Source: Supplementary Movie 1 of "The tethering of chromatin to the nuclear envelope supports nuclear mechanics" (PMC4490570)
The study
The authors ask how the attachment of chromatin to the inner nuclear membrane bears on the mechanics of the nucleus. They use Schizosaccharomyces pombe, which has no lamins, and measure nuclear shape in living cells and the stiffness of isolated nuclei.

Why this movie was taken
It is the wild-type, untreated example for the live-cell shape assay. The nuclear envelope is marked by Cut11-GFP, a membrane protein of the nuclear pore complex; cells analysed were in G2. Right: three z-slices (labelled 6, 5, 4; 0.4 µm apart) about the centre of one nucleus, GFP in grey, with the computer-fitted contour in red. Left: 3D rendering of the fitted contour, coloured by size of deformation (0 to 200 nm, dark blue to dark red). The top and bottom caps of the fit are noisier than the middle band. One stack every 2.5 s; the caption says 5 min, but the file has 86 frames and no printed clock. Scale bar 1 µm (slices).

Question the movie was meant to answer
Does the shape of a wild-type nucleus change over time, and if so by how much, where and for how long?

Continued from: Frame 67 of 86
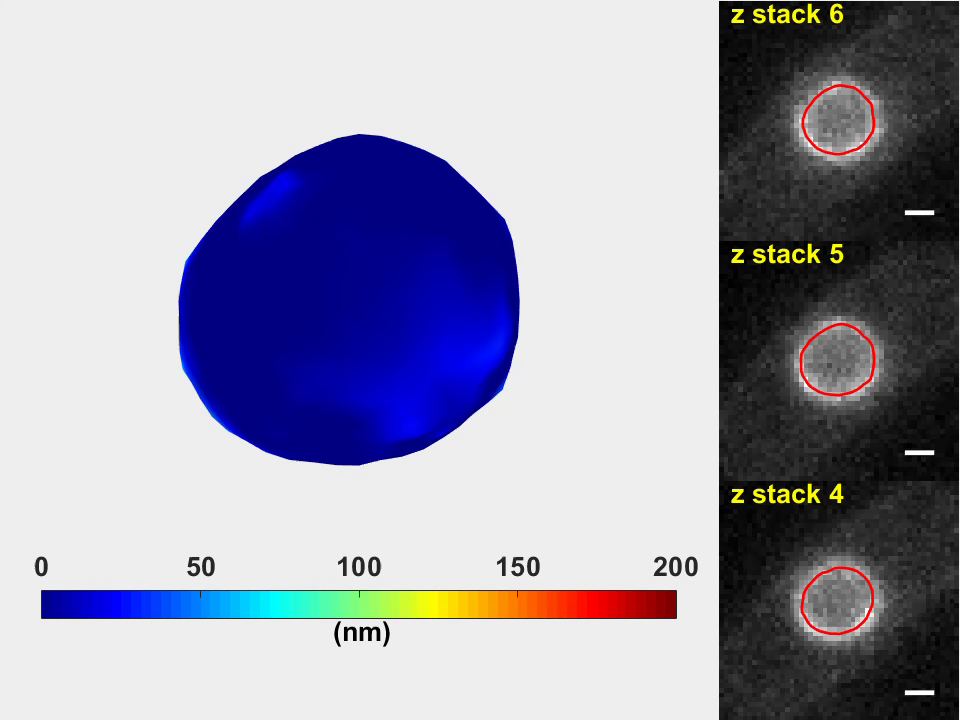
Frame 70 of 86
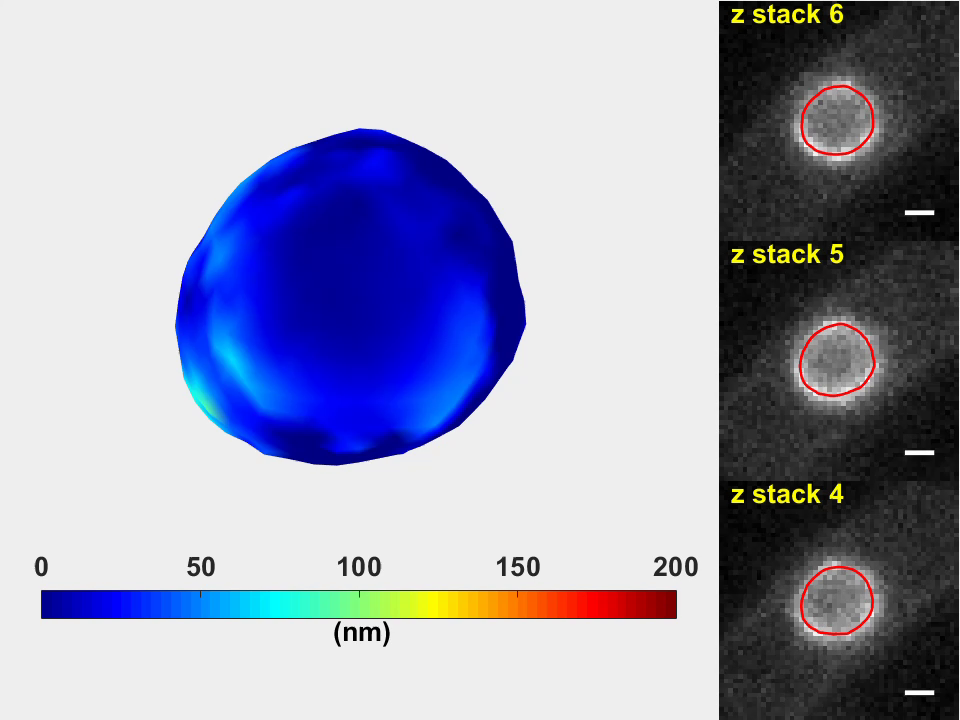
The nuclear envelope stays near its resting shape for 5 s, then rises on one flank in the last 2.5 s, to roughly 90 nm at the rim with a band of about 60–70 nm beside it. The preceding stacks show only patches of about 50–65 nm that change edges, so no steady build-up leads into it.

If the rendering shares the slices' orientation, this flank faces a cell tip, where a microtubule bundle acting along the cell axis could push or pull on the envelope. Chromatin moving inside could do the same.

However, much of the rim rises at once, including a crescent of about 40–50 nm across the nucleus, and the Cut11-GFP rim barely changes. That resembles the earlier one-stack rise that proved to be a probable loose fit, so this is not yet a third push; only persistence on the same flank would support one.

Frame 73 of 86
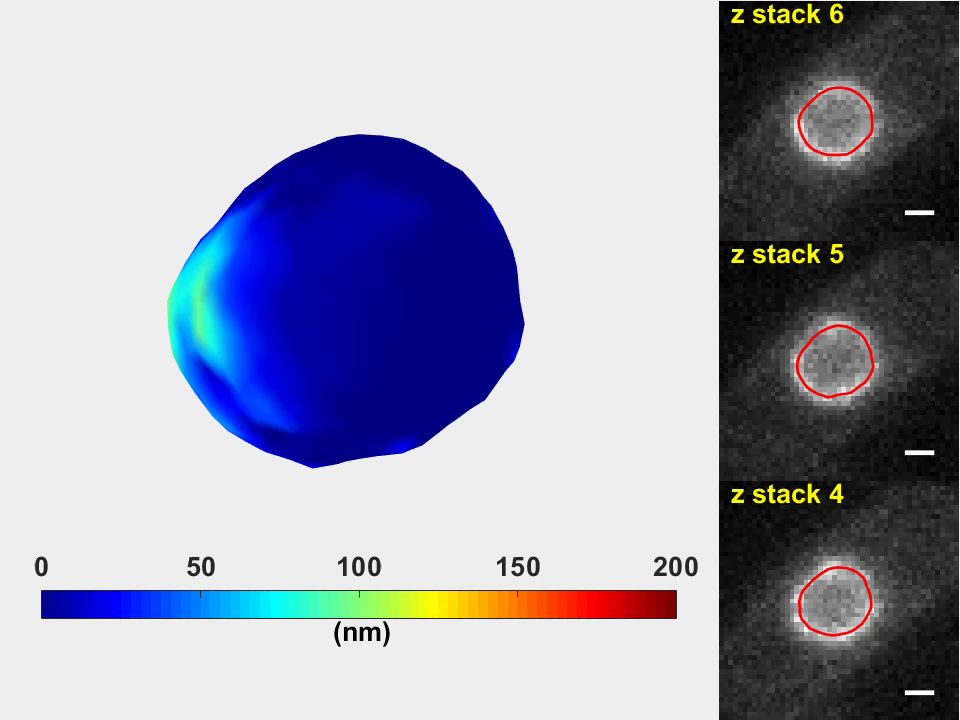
The nuclear envelope starts to bulge outward on one flank, and this time the rest of the surface is quiet. The site that read about 90 nm does not hold: within 2.5 s it falls to about 50 nm while an adjoining edge reads about 80 nm, so that rise was not the start of a sustained push there. The displacement then appears further round the rim at about 65 nm and grows to roughly 95–100 nm over the last 2.5 s, as most other areas drop to near zero.

All three slice contours extend about 0.1 µm on this flank while the opposite edge barely moves, which favours a local bulge over a loose or off-centre fit. A microtubule bundle loading the envelope, or chromatin shifting inside, could produce it. If the views share an orientation, this flank lies obliquely between a cell tip and a long side, so it does not clearly favour either. Only two stacks show the growth, and no recoil is visible yet.

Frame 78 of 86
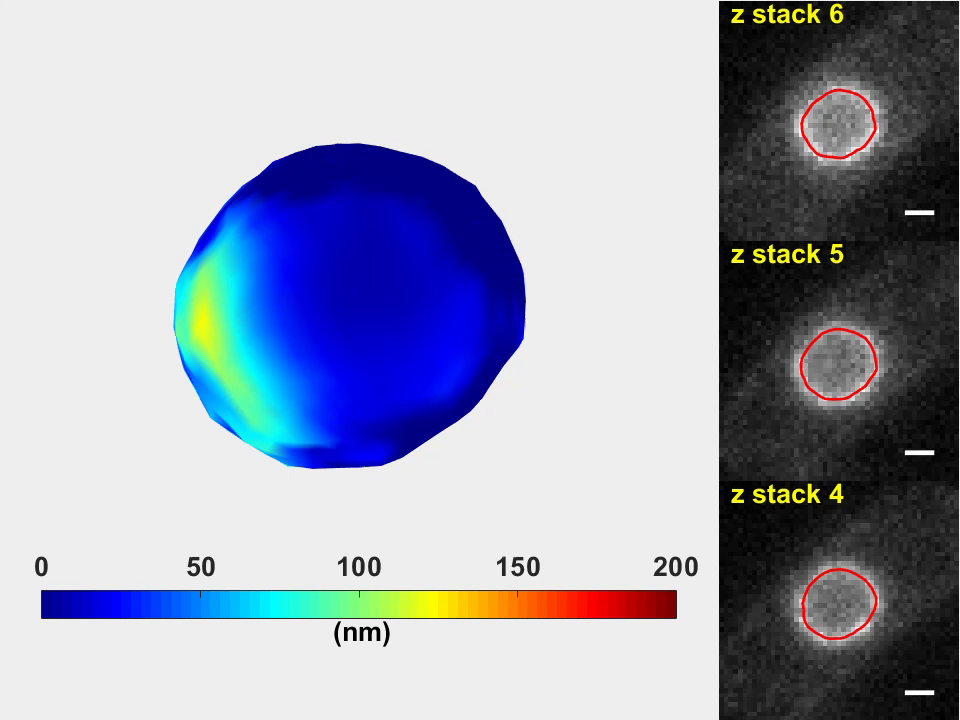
The same side of the nuclear envelope keeps reading displaced outward, but unsteadily. The site at about 95 nm falls to about 60 nm within 2.5 s, and 2.5 s later no part of the side exceeds about 55 nm, so the growth I described was not the start of a steadily rising bulge. The peak then moves round past the flank that faces a cell tip, reaching about 110 nm and easing to about 85 nm. In the last 2.5 s it jumps back to the first flank at about 120 nm, with a band of about 90–100 nm joining the two sites.

Persistence on one side for 12.5 s argues against noise alone and fits a repeatedly renewed load, probably a microtubule bundle with a shifting contact, or chromatin moving inside. The individual peaks are less secure: each lasts one or two stacks, and at the end the slice contours, centred on the nucleus, do not extend on the first flank. The nucleus has crept about 0.1 µm toward the raised side, but the cell around it seems to drift the same way. Bending above or below the slices, or movement of the whole nucleus, could therefore account for part of the final rise, whose recoil is not yet visible.

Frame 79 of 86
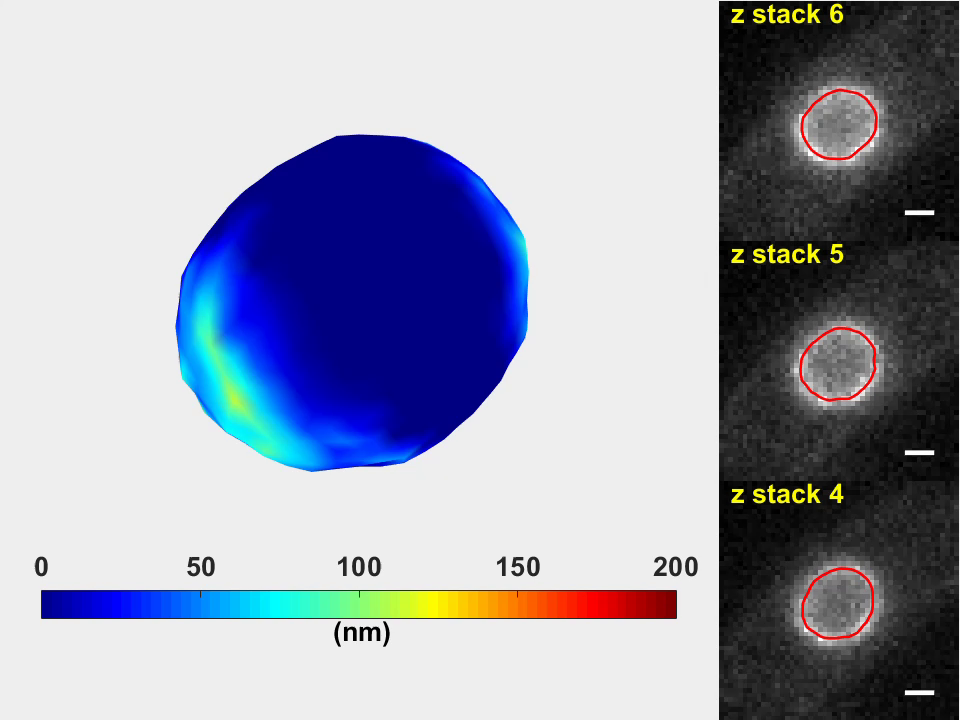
The nucleus now looks slightly more drawn out along the cell's long axis. The envelope's peak displacement leaves the flank that read about 120 nm, which falls to about 80–90 nm, and returns to the flank facing a cell tip at about 105–110 nm. The side has thus stayed raised for about 15 s, which strengthens the case for a real, renewed load, while the 2.5 s jump of the peak keeps its exact site and height uncertain.

A patch of about 60–70 nm also appears on the opposite flank, toward the other tip, while the sides between read near zero. An off-centre fit would raise one side and not two, so this pairing favours true elongation. The contours are a little oval along the cell axis in nearly every stack, but here they lengthen by about 40–60 nm at both ends, more than in the stack before. Microtubule bundles acting along the cell axis could stretch the nucleus like this, as could chromatin rearranging inside. The opposite patch rests on one stack, and recoil remains incomplete.

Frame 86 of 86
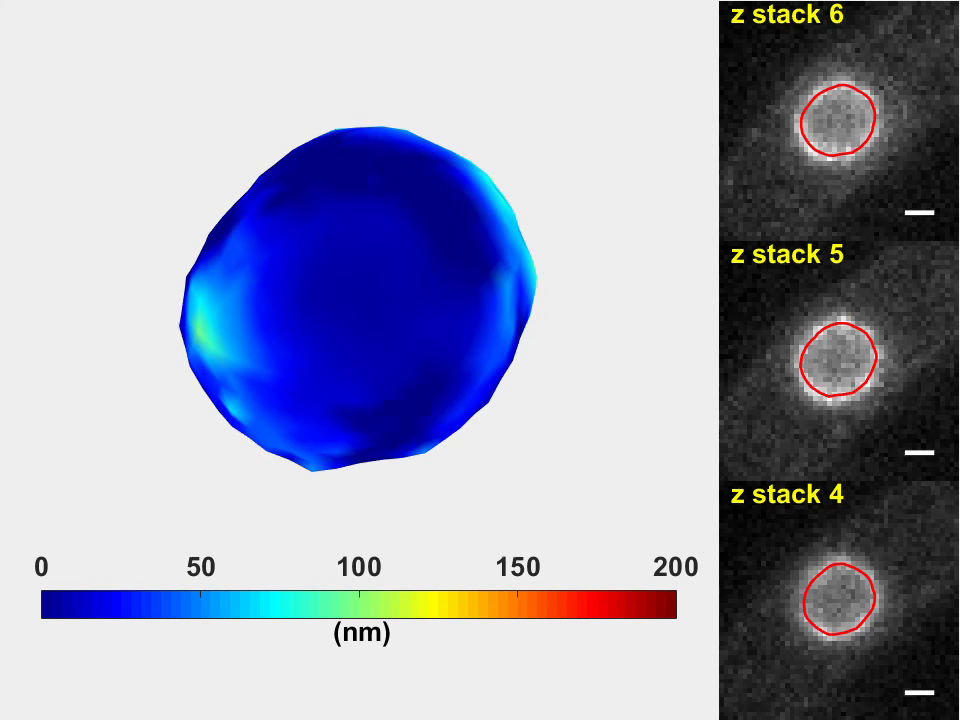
The raised side of the nucleus reaches its largest displacement since the first bulge, and is partly subsiding as the movie ends. It climbs from about 105 nm to roughly 165 nm within 7.5 s, eases to about 115 nm, returns to about 130 nm, then falls to about 90 nm over the last 5 s. The side has read raised for more than 30 s. Its peak lies mainly obliquely between cell tip and long side, which fits a renewed load whose contact shifts, perhaps a microtubule bundle, or chromatin moving inside.

The slices support this bulge less than the first: their contours extend by only about 25–50 nm on this side, and the highest readings lie off the equator. It may bend the envelope beyond the slices, or partly reflect a shifted nucleus. The opposite patch fades to near zero as the reading grows, so the elongation was brief; the patch later returns at about 70 nm.

Over about 3.5 min, this wild-type nucleus mostly stays within 80–90 nm of its resting shape. One large bulge is clear in the contours and recovers without a dent, consistent with an elastic envelope and tethered chromatin; the later ones are less certain, and recovery from this one is not seen.

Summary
In fission yeast, which has no lamins, the nuclear envelope must hold its shape by other means, probably including chromatin tethered to the inner membrane. Cut11-GFP shows a closed, nearly round interphase nucleus throughout, slightly longer along the cell axis (times from 2.5 s per frame). Its surface mostly stays within about 80–90 nm of the resting shape, but reads farther out three times for several stacks. The first bulge stays at 140 nm or more for about 12 s between roughly 20 and 33 s, crests near 180 nm, and is near zero by about 48 s. Mostly weak, shifting patches follow, apart from a single stack near 120 nm at 95 s. The second rise reaches about 105 nm at 150–152 s and subsides over about 10 s. The third starts at about 178 s, climbs unsteadily to about 165 nm near 202 s, and has partly subsided at the end (212.5 s). Local rise and recoil of the first suit a springy shell under transient load. Microtubule bundles are known to push on the nucleus in unperturbed cells (PMC6829894), but they are not visible here.

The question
Partly answered. This nucleus does change shape: the first bulge (frames 8–18) is unmistakable, because the slice contours, centred on the nucleus, extend by about 100 nm on that flank, and it recovers fully. The second (59–65) and third (72–86) are less certain. Their centred contours extend by about 10 nm and 25–50 nm, so a small movement of the whole nucleus, or bending beyond the slices, may account for much of them. The sites differ and their peaks wander, so no fixed site emerges. Sizes are uncertain because they are near or below one camera pixel, the scale counts only outward displacement, and the fit can jump 30–40 nm between stacks (57–58). One nucleus cannot give typical values. The file covers 3.5 of the stated 5 min, unless its frames are further apart than stated.

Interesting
First, the second rise faces the cell's long side (frame 62), where pushing along the cell axis is not an obvious cause, and the contours barely change shape. It may be a shift of the nucleus rather than a bulge. Moderate confidence in the weak contour support, low in the cause. Image mCherry-tubulin and a spindle pole body marker with Cut11-GFP and a fixed cell-wall reference, then depolymerise microtubules with MBC.

Second, the envelope may also move inward: at frame 55 all three contours flatten by about 70–90 nm on one flank for one stack, where the scale reads zero. Low confidence, from one stack. A signed deformation map with faster imaging would test it, and fixed cells would measure fit noise.

Third, the first bulge fell over about 15 s, which could reflect envelope viscosity or a load withdrawn gradually. High confidence in the fall, low in the cause. Sudden microtubule cutting by laser, in wild type and in strains lacking Heh1/Lem2, Heh2 or Ima1, could separate them; labelled chromatin or nucleolus would test an internal source.

